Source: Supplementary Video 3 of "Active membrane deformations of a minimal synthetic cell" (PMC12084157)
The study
The authors build a cell-free system. They enclose short stabilised microtubules, kinesin motors, the crosslinker anillin and ATP inside giant lipid vesicles (mean radius about 25 µm), film membrane and microtubules together, and compare these vesicles with passive ones and with simulations.

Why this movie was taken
It is an example of the fast single-plane recordings from which the vesicle contour is traced over time for shape analysis. One active vesicle (motors and ATP present) is imaged by confocal microscopy at its equatorial plane. Red is the lipid membrane (Texas Red lipid is listed in the methods); white is fluorescent microtubules. Single panel. The printed clock runs from 0 to 99800 ms; the caption gives 100 ms per frame, but the file has 598 frames. The caption gives the scale bar as 50 µm; the vesicle would then be larger than the stated mean, so the scale is uncertain. Protein concentrations are not stated for this movie.

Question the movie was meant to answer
How do the vesicle outline and the microtubules inside it behave over time at the equator, and is there any relation between the two?

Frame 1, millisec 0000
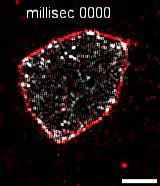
The vesicle is a minimal cell: a lipid membrane enclosing short stabilised microtubules, anillin that crosslinks them into bundles, and kinesin that burns ATP to walk along them. Motors bridging two filaments can slide them apart, so bundles lengthen, buckle and push on whatever confines them. The membrane resists stretching but bends easily; if it has spare area, pushing from inside can reshape it, and the new shape can in turn steer the bundles. Following both at the equator tests whether outline and filaments move together.

At the start the vesicle is already far from round. Its membrane runs in nearly straight stretches between blunt corners, which a taut, pressurised vesicle would not do, so it probably has excess area and is under uneven load. Microtubules are concentrated in bright clumps near the membrane, notably at several corners, while the straight upper-left stretch has fewer against it and the interior holds scattered, mostly dimmer clumps; the finest grain there may be image noise. No long bundle spans the vesicle in this plane. Filaments may be pushing the corners out, or simply collecting in corners that formed otherwise. One frame cannot separate these, nor show that the motors are working.

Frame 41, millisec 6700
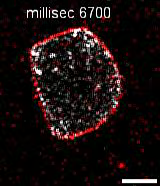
The vesicle is reshaping within seconds, and its microtubule clumps move with the outline. The upper-right corner slides along the rim toward the top apex, with a bright clump inside it throughout, until by about 4600 ms the two corners have nearly merged. From about 3500 ms a thin lipid tube, with no obvious filaments in it, sticks out from the tip of this travelling corner. The left corner moves inward and up, also keeping its clumps. The corners move toward each other, so rigid rotation in the plane cannot explain this. The vesicle narrows with little loss of height. Contents probably shifted partly out of plane, unless tilt or drift changed the section.

The earlier excess-area reading is strengthened: this membrane deforms easily. A crosslinked bundle pushing or turning against it would explain clump and corner travelling together, but a moving corner could also carry filaments along, and a tube under tension would itself draw the membrane to a point. The corner covers about 7% of the vesicle's width per second, roughly 10 µm/s by the stated scale bar and 4 µm/s if the vesicle is nearer the usual size. Kinesin-1 moves microtubules at about 1 µm/s in gliding assays (PMC3108588), so combined sliding, elastic release or flow is likelier. Passive fluctuation cannot be excluded without a control.

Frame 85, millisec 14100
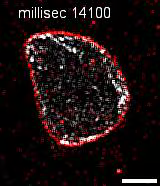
The vesicle loses its top corner while its microtubules keep moving along the rim. The top apex relaxes into a smooth arc by about 9200 ms as its clump spreads along the membrane toward the upper-left corner, so the clump is carried on rather than simply breaking up. Some of its filaments form a strand angled inward, and by 14100 ms a longer strand slants away from the arched membrane. This fits a bundle that stops propping the apex and lets it round, although a strand entering the focal plane would look similar.

On the right flank, filaments and a blunt corner appear together: the membrane is already bent to about twice its mean curvature by 9500 ms, with microtubules against it, and is no sharper at 14100 ms although the band there has become denser. The order is therefore unresolved, and denser filaments do not make a sharper corner here. The upper-left corner keeps its filaments but becomes rounder, so filament presence alone does not set sharpness.

The section widens again with little change in height, so the earlier narrowing was reversible, probably through exchange with out-of-plane regions or tilt.

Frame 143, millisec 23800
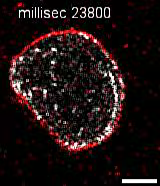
The vesicle keeps shifting its corners as its microtubules stream in opposite senses along the two sides and lengthen into arrays. The left corner moves down and outward with its filaments while the right corner slides down its flank with its own by about 19000 ms; these opposite senses of travel exclude rigid rotation in the plane. Crosslinked arrays sliding over one another, or flow they drive, could move both sides at once. The bottom sharpens from 17300 to 19000 ms around a clump at its tip, with neither clearly first.

On the left, a hooked bundle appears against the nearly straight membrane by 19000 ms, and a short lipid stub protrudes outside beside it from about 20300 ms. The corner then broadens down toward this place, becoming a filament-lined lobe by 23800 ms. This fits filaments preceding reshaping and perhaps poking the membrane, though no filaments can be made out in the stub and outside pulling is possible. The slanted strand beneath the top breaks into spots, leaving smooth membrane with few filaments against it.

By 23800 ms, a long curved band follows the rounded right flank, partly separated from the membrane. Probably, spread-out filaments distribute load and remove the corner; equally, the curved wall may bend and align a bundle that isn't anchored to it.

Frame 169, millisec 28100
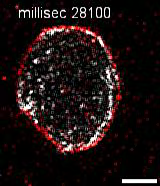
The vesicle draws its left lobe together into one filament-filled corner, toward which microtubules stream from both sides. The lobe's upper shoulder flattens by about 25300 ms, while a dense clump stays in its lower corner as that corner moves down and inward. A thin lipid tube juts out beside the clump, clearest at 24900 to 25800 ms and nearly gone from view by 28100 ms; filaments may have poked it out, or outside attachment may have pulled it, but it shows no obvious filaments. The corner and the bottom tip approach each other, shortening the nearly bare membrane between them, so the vesicle narrows and lengthens without turning rigidly. Loss of filament support at the shoulder could explain the rounding, though the clump may simply travel with its corner.

Two interior bundles near this lobe stay paired, and the outer one swings downward. This suggests crosslinking, or shared fluid flow, couples the interior to the moving edge.

On the right, the curved band persists and shifts inward with the flank, its upper part still separated from the membrane. Direct contact along its whole length is therefore unnecessary for joint movement. At the upper left, filaments line the membrane from about 26600 ms as a blunt shoulder forms, with neither clearly first.

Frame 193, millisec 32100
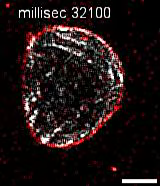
The vesicle changes from a tapered oval to a D shape while its microtubules redistribute. Filaments already line the upper-left shoulder when it sharpens, by 29500 ms; it then moves outward as the left wall straightens. The lower-left corner opens, and its clump spreads into a chain along the membrane. So filaments probably keep bearing on the wall, but over a longer stretch. The bottom clump slides toward this chain, continuing their convergence.

On the right, the long band thins along its lower half as that flank flattens from about 30200 ms, leaving a filament-lined bulge above. Losing internal support would explain this, but band and wall change too closely together to order.

Beneath the top, a strand angles off the membrane at 30800 ms, and several near-parallel ones lie deeper by 32100 ms. Motors may be splaying a bundle off the membrane; equally, bundles from another plane may be turning into view. The arch stays smooth, so these strands need not be pushing on it.

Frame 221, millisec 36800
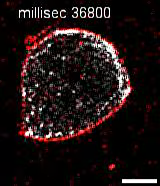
The vesicle pulls into a teardrop between two filament-filled corners, widening while losing height. On the right flank, microtubules already double up against a blunt wall by 33700 ms; the wall becomes pointed around a bright clump by 34600 ms, and the point then moves down and outward. Again filaments precede sharpening, which favours pushing. At the lower left, the bottom clump moves into a corner that tightens around it, with neither clearly first. The nearly bare wall between them straightens, as expected of membrane drawn between two props.

The strands beneath the top do not keep splaying inward. They appear to join the right-hand band as one long arc by 34600 ms, then close onto the upper-right wall by 36800 ms, which weakens the splaying idea. Motor sliding could extend such a bundle, but strands sweeping through the focal plane would look similar.

At the upper left, the shoulder withdraws, leaving a small membrane ring without obvious filaments outside. This is probably a bud of spare membrane or an attached vesicle, and it may have exaggerated that shoulder's earlier sharpness.

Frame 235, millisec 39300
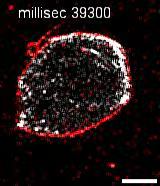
The vesicle turns its teardrop outline: the right corner travels down, the lower-left corner moves up, and each keeps its microtubule clump. The upper-right wall meanwhile swells into a filament-lined shoulder. All three moves share one rotational sense, so some turning of the contents in the plane is possible here. The bud at the upper left instead shifts slightly down and inward, against that sense. Probably the deformation travels round the edge without the whole membrane rotating, unless the bud is held from outside.

Beneath the upper-right wall, a straight strand appears by 37700 ms, its outer end near the dense band, and persists past 38400 ms before shortening to fragments. This revives the splaying idea I had weakened: a stiff bundle freed from the curved wall would straighten, with or without motor sliding, though a bundle tilting through the focal plane would look similar. A lipid spot sits at its inner end, perhaps attached.

The band lined this wall before it bulged, consistent with pushing. On the left, a second filament-lined corner forms, with neither clearly first.

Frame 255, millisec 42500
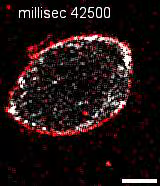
The vesicle stretches into a lemon shape as filament support shifts from its right corner. That corner blunts by about 41000 ms while a dense microtubule clump still sits against it, so filaments alone do not hold a corner. From about 40700 ms a straight bundle runs from that clump down toward the formerly bare lower-right wall, where filaments then gather, and they thin midway up the right flank. At the upper right, the dense band is already present when its shoulder sharpens by 42100 ms, again consistent with pushing.

The lower-left tip moves steadily outward and up, with its clump inside, while the second left corner flattens although filaments remain beside it. The tip nears that nearly stationary clump, and the bud barely moves, so rigid turning is unlikely.

The strand beneath the upper-right wall gains neighbours, then a long arc parallels the right wall by 41400 ms and leads down into the straight bundle. The upper arc has mostly faded by 42500 ms, while straight bundles still cross inside the lower-right wall. The network therefore holds curved and straight bundles side by side, as expected if crosslinks or flow bend some of them away from the membrane. Such rapid changes suggest bundles sweeping through the focal plane, rather than motor sliding alone.

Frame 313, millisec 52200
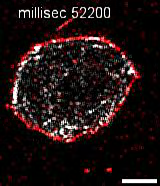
The vesicle exchanges its lemon outline for a polygon as microtubules that had collected at its left end move apart. The left tip first moves up while its clump stays below it, spreading into a long band along the lower-left wall by 47400 ms; there the tip rounds, as expected if its prop is lost. Within about another second that band slides along the wall to the bottom and thins, while the upper-left clump climbs the other way. Two streams leaving the tip explain its loss better than the band merely vanishing, although some bundles may also swing out of plane; the sweep is too fast for single kinesins.

The upper-left shoulder becomes distinct around its climbing clump by 49100 ms, but the bud was leaving that place, so the order there is unsure. Filaments gather at the bottom before it becomes pointed by 52200 ms, which favours pushing, though they are already thinning as it sharpens. The left wall straightens while only faintly lined, with a strand set back inside; a dense band then fills in by 50600 ms, so filaments can settle against an already reshaped wall. That band ends short of a nearly filament-free left tip.

The upper-right corner slides down its flank and sharpens around its clump. The bud disappears by 47400 ms, probably out of plane or reabsorbed, while a thin lipid strand, perhaps a tether, persists outside.

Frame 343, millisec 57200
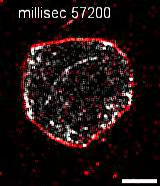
The vesicle draws in its left tip and becomes a compact polygon, narrower with little gain in height. That tip had almost no filaments inside and shrinks to a nub by 53800 ms, as expected of membrane without a prop. The neighbouring microtubule band then slides down and wraps the blunter lower-left corner by 55500 ms, so withdrawal precedes filament arrival here. At the upper left, filaments are present before the corner sharpens around them by 57200 ms, again consistent with pushing.

The right corner moves down as the bottom tip moves toward it, excluding rigid turning. The bottom tip leaves its main clump behind, so that clump probably does not support the apex directly. Filaments line the shortened wall between them, and from about 55500 ms a short lipid tube without obvious filaments projects outward from it; it may store spare membrane or be held from outside.

A long curved bundle appears beneath the top by 55500 ms and persists, away from the membrane. The wall is therefore not directly bending it; crosslinks, motor stress or flow could, though it may have tilted into view. The nearly bare top stays smooth.

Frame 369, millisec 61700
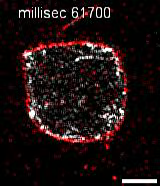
The vesicle loses its two lower-right corners and becomes a rounded square, while its microtubules spread along the walls. The bottom tip blunts by 58700 ms and the right corner by about 60200 ms, and the straight wall between them bows out. Filaments stay nearby in both places: the right clump moves down and ends as a loose mesh, partly off the membrane. So a filament mass alone does not keep a corner sharp; its stiffness, or how it bears on the wall, probably matters more. The upper-left corner, by contrast, stays sharp around its clump.

At the upper right, filaments line the formerly bare slanting wall by 60200 ms, before the shoulder becomes squarer by 61700 ms. This again fits pushing, though the two changes overlap.

The curved interior bundle first extends toward the right wall, then shortens in view to a nearly level segment beside the lined shoulder. Its neighbours may pull or carry it, but tilt or breakage could also shorten it. The section shrinks in both width and height, which favours exchange with out-of-plane regions or a shifted focal plane.

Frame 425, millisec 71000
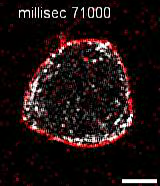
The vesicle opens from a rounded square into a broad-based triangular outline as filament support moves from corner to wall. The upper-left corner rounds by about 65000 ms although filaments increase inside it. They spread into a chain, then a dense band lies along the left wall as it flattens into a slant by 69500 ms. A band lying along the membrane probably spreads its load; a clump focuses it.

At the lower right, membrane changes first. A corner sharpens by 63000 ms beside the lipid tube, while the filament mesh is still loose and partly behind it; filaments fill it only by 66400 ms, and corner and clump then climb together. This argues against pushing alone, and the tube could have drawn the corner out. At the upper right, a lipid fold without filaments stands off the wall from about 63800 to 68500 ms, probably spare membrane, so the order of filaments and corner there cannot be judged. The lower-left tip sharpens outward with few filaments at its apex, so neighbouring walls may shape it.

The interior strand breaks into fragments. Outside, lipid resembling the lost bud reappears where the tether meets the rim, which weakens reabsorption and leaves external pulling possible. The section widens and heightens, reversing the earlier shrinkage, as out-of-plane exchange or a focal shift would.

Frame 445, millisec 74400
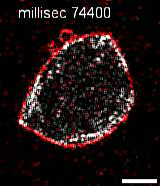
The vesicle stretches along the line between its lower-left tip and upper-right corner, while its microtubules form longer arrays against the walls. The left band extends down toward the tip as the wall above straightens. The tip sharpens outward, and a compact clump stands out at its apex by 73200 ms. That qualifies my point that neighbouring walls alone may shape it, though neither change is clearly first.

The right corner climbs, rounding at about 72300 ms and sharpening again by 74000 ms with filaments inside throughout. It therefore isn't a fixed prop. Below it, filaments already line the curved lower-right wall before it flattens, partly as rows set off from the membrane, as a stiffer crosslinked layer might. On the upper-right wall the order reverses: it straightens by 73200 ms, before a dense band fills in by 74000 ms, perhaps sweeping into plane.

The bud returns as a ring beside a second lipid patch, both without obvious filaments, so it probably left the plane rather than being reabsorbed.

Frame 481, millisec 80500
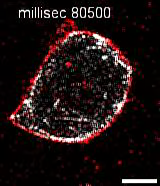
The vesicle replaces its upper-right corner with a new one lower on that flank, where a microtubule strand has met the wall. By 76400 ms the strand angles out from the interior with its end at the membrane, and the wall above it dents inward. That dent supports slack membrane hanging between props, though inward pulling is possible. The flank swells smooth by 77400 ms with filaments still there, then a corner sharpens near that spot by 78400 ms and is densely lined by 80500 ms. This order favours a bundle pushing end-on.

The lower-left tip lengthens around its clump while the dense band on the left wall thins to a chain. Tip support therefore probably doesn't need that band.

Lipid spots inside, perhaps small vesicles, hold nearly still from 77400 ms while the edge moves, arguing against strong bulk flow, at least locally. Near the bottom, a nearly straight bundle appears and lengthens in view, by sliding or by tilting into plane.

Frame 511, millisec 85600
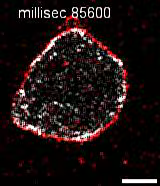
The vesicle spreads its sharp lower-left tip into a broad lobe as the clump that filled it disperses. The tip blunts gradually, mostly from about 82000 to 84500 ms, while filaments scatter inside, and the wall above dents inward, as slack membrane beside a propped region would. By 84700 ms a clump sits at the lobe's upper shoulder; the dent then fills in and the left wall bows outward. A dense band lines the upper-left wall by 84700 ms, but neither band nor bulge clearly comes first. One of the interior lipid spots stays in place throughout, so the edge still moves without strong bulk flow at that spot.

On the upper right, a microtubule band set off from the membrane thins to spots, yet the nearly bare wall stays straight. Membrane stretched between two corners probably keeps it flat, so a lining band isn't required. The right corner rounds, then sharpens higher up around a clump by 85600 ms, again a movable rather than fixed prop.

The top narrows to a filament-lined apex beneath the bud, so external pulling could contribute there. The straight bundle near the bottom is lost, by breakup or tilting out of plane.

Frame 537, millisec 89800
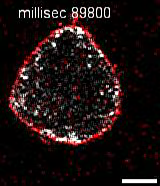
The vesicle gathers its lower-left lobe back into a corner, then lets that corner blunt as its microtubules disperse. By 87100 ms the tip is narrow, with a dense band along the lower-left wall leading into it; part of that band was there beforehand, consistent with pushing along the wall. Lipid without obvious filaments stands off the outside of this wall from about 87400 ms, probably spare membrane drawn into a tube or fold. The tip then climbs, and by 87700 to 88300 ms inner strands run roughly parallel to the band, perhaps bundles splaying from it or tilting into view. As the strands fragment and the band fades near the tip, the corner rounds, leaving filaments concentrated toward the bottom.

On the right, the corner's clump thins by 87100 ms, before the flank smooths by about 88300 ms, as expected when a prop is lost. The upper-left band also breaks into spots, yet that wall bends little, again showing that a lining isn't needed.

The top apex keeps its dense clump while the bud dwindles in view, which favours internal support, although an out-of-plane bud could still pull.

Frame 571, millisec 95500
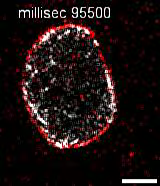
The vesicle draws in its left corner and becomes a tall, narrow oval while its microtubules shift from corners to long wall bands. The corner is already rounding at 90900 ms; a dense band then forms along the lower-left wall by 91700 ms. As that wall straightens, short strands angle inward from the band at 92700–93600 ms, then a straight bundle remains slightly off the membrane. Splaying followed by realignment would fit, though tilting bundles would look similar.

Elsewhere, membrane changes first. The upper-left wall bows out with few filaments by 92700 ms, and a dense lining appears only by 95500 ms. A thin lipid tube, without obvious filaments, extends outward from this bowing stretch at 92400 to 94100 ms and is nearly gone by 94800 ms, so pulling from outside could have helped there. A blunt lower-right corner forms by 91700 ms, before the right wall's band fills in. These filaments probably settled or swept against reshaped walls, unless out-of-plane bundles pushed them. By contrast, the bottom clump precedes the narrowing of its tip.

The top apex stays pointed around its clump after the bud is largely lost from view, favouring internal support. The section again narrows with little height gain.

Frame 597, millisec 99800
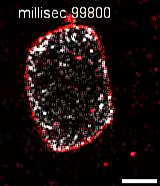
The vesicle ends the recording still reshaping, trading its oval for a slanted polygon as microtubules regroup from wall bands into corners. At the upper left, the dense band slides down the wall by 97700 ms; the shoulder sharpens modestly around it only by 99200 to 99800 ms, consistent with pushing. On the right, the long band persists to about 97700 ms, then breaks into spots, while the blunt lower-right corner stays about equally sharp with filaments inside, so losing the neighbouring band does not release it. The lower-left band fragments by 96100 ms, yet its wall stays fairly straight, so a lining isn't needed there.

The bud returns by 97000 ms, so it had probably only left the plane. Membrane beneath it stays gently arched while the filament-filled upper-right corner forms beside it, which argues against strong external pulling.

Overall, sharply bent membrane tends to hold more filaments, but filaments do not generally arrive first: around the whole rim their match with the outline is best when curvature is taken one to two seconds earlier. Pushing remains plausible for single corners; a single plane without a passive control cannot prove it.

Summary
The vesicle is a membrane bag whose shape changes continually around a crosslinked microtubule network. Kinesin burning ATP can slide filaments apart, so bundles lengthen, bend and push; slack membrane yields, and its curved wall can steer the bundles in turn. The vesicle starts as a blunt-cornered polygon with microtubules concentrated near the membrane (0 ms). It becomes D-shaped with long bundles beneath the top (32100), a teardrop (36800), a lemon (42500), then a polygon (52200) and a rounded square (61700). It stretches around a filament-filled lower-left tip (74400–80500), spreads that tip into a lobe (85600), narrows to a tall oval (95500) and ends as a slanted polygon (99800). Microtubules stream along the membrane in bands that last tens of seconds: two opposing streams converge on the lower left until about 46000 and part from it at 47000–49000. The study's flow movie (Supplementary Video 7), which appears to show the same vesicle, maps the same opposing flows. Thus rigid rotation in the plane cannot explain the movement. Changing section area (about a quarter) probably reflects exchange with out-of-plane regions, tilt or focal drift.

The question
The movie answers partly. The outline reshapes within seconds, while microtubules stay enriched near the membrane and keep regrouping. The two are related: around the rim, membrane bent more sharply carries more filaments, but only weakly (correlation about 0.2, against nearly zero when outline and filaments are misaligned). The match is best with curvature one to two seconds earlier, so filaments do not generally lead; clumps trailing behind moving corners could give the same result. Single events go both ways. Filaments precede sharpening at 33000–36000 and 76200–78700, which favours pushing. Membrane changes first at 62000–66400, at the upper left at 92000–95500, and where walls straighten before bands fill in at 49100–50600 and 73200–74000. Corners also blunt with filaments still inside at 41000 and 65000. Influence probably runs both ways. One plane of one vesicle cannot prove cause or separate motor activity from passive fluctuation.

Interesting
1. Corners travel along the rim with their clumps, as at 0–4600 and 66400–74000 ms, the first at about 7% of the vesicle's width per second. That is roughly 10 µm/s by the stated bar, or 4 µm/s if the bar is really 20 µm, as comparison with Supplementary Video 7 suggests; kinesin-1 glides microtubules at about 1 µm/s (PMC3108588). Combined sliding, elastic release or flow could drive them. I am fairly sure of the movement, unsure of the cause. Fast volumetric imaging while varying ATP, with tracer beads, would test this.

2. Lipid without obvious filaments projects outside the rim: a bud at the upper left that disappears by 47400 and returns by 74400, and short-lived thin tubes, at the travelling corner (3500–5000), beside the lower-left clump (20300–28000), at the lower right (55500–64000) and at the upper left (92400–94800). They may store spare membrane, be poked out by filaments too faint to see, or be held from outside; in the poking movie of another vesicle, such tubes contain microtubules. I am confident they are there, not of their origin. Brighter filament labelling and cutting a tube would test this.

3. One interior lipid spot stays within about 5% of the vesicle's width from 77000 to 87900 while the edge moves. Forces may act mainly at the periphery, or a network may trap the spot. My confidence is moderate for the stillness, low for the cause. Inert beads tracked in three dimensions, with and without anillin, would distinguish these.

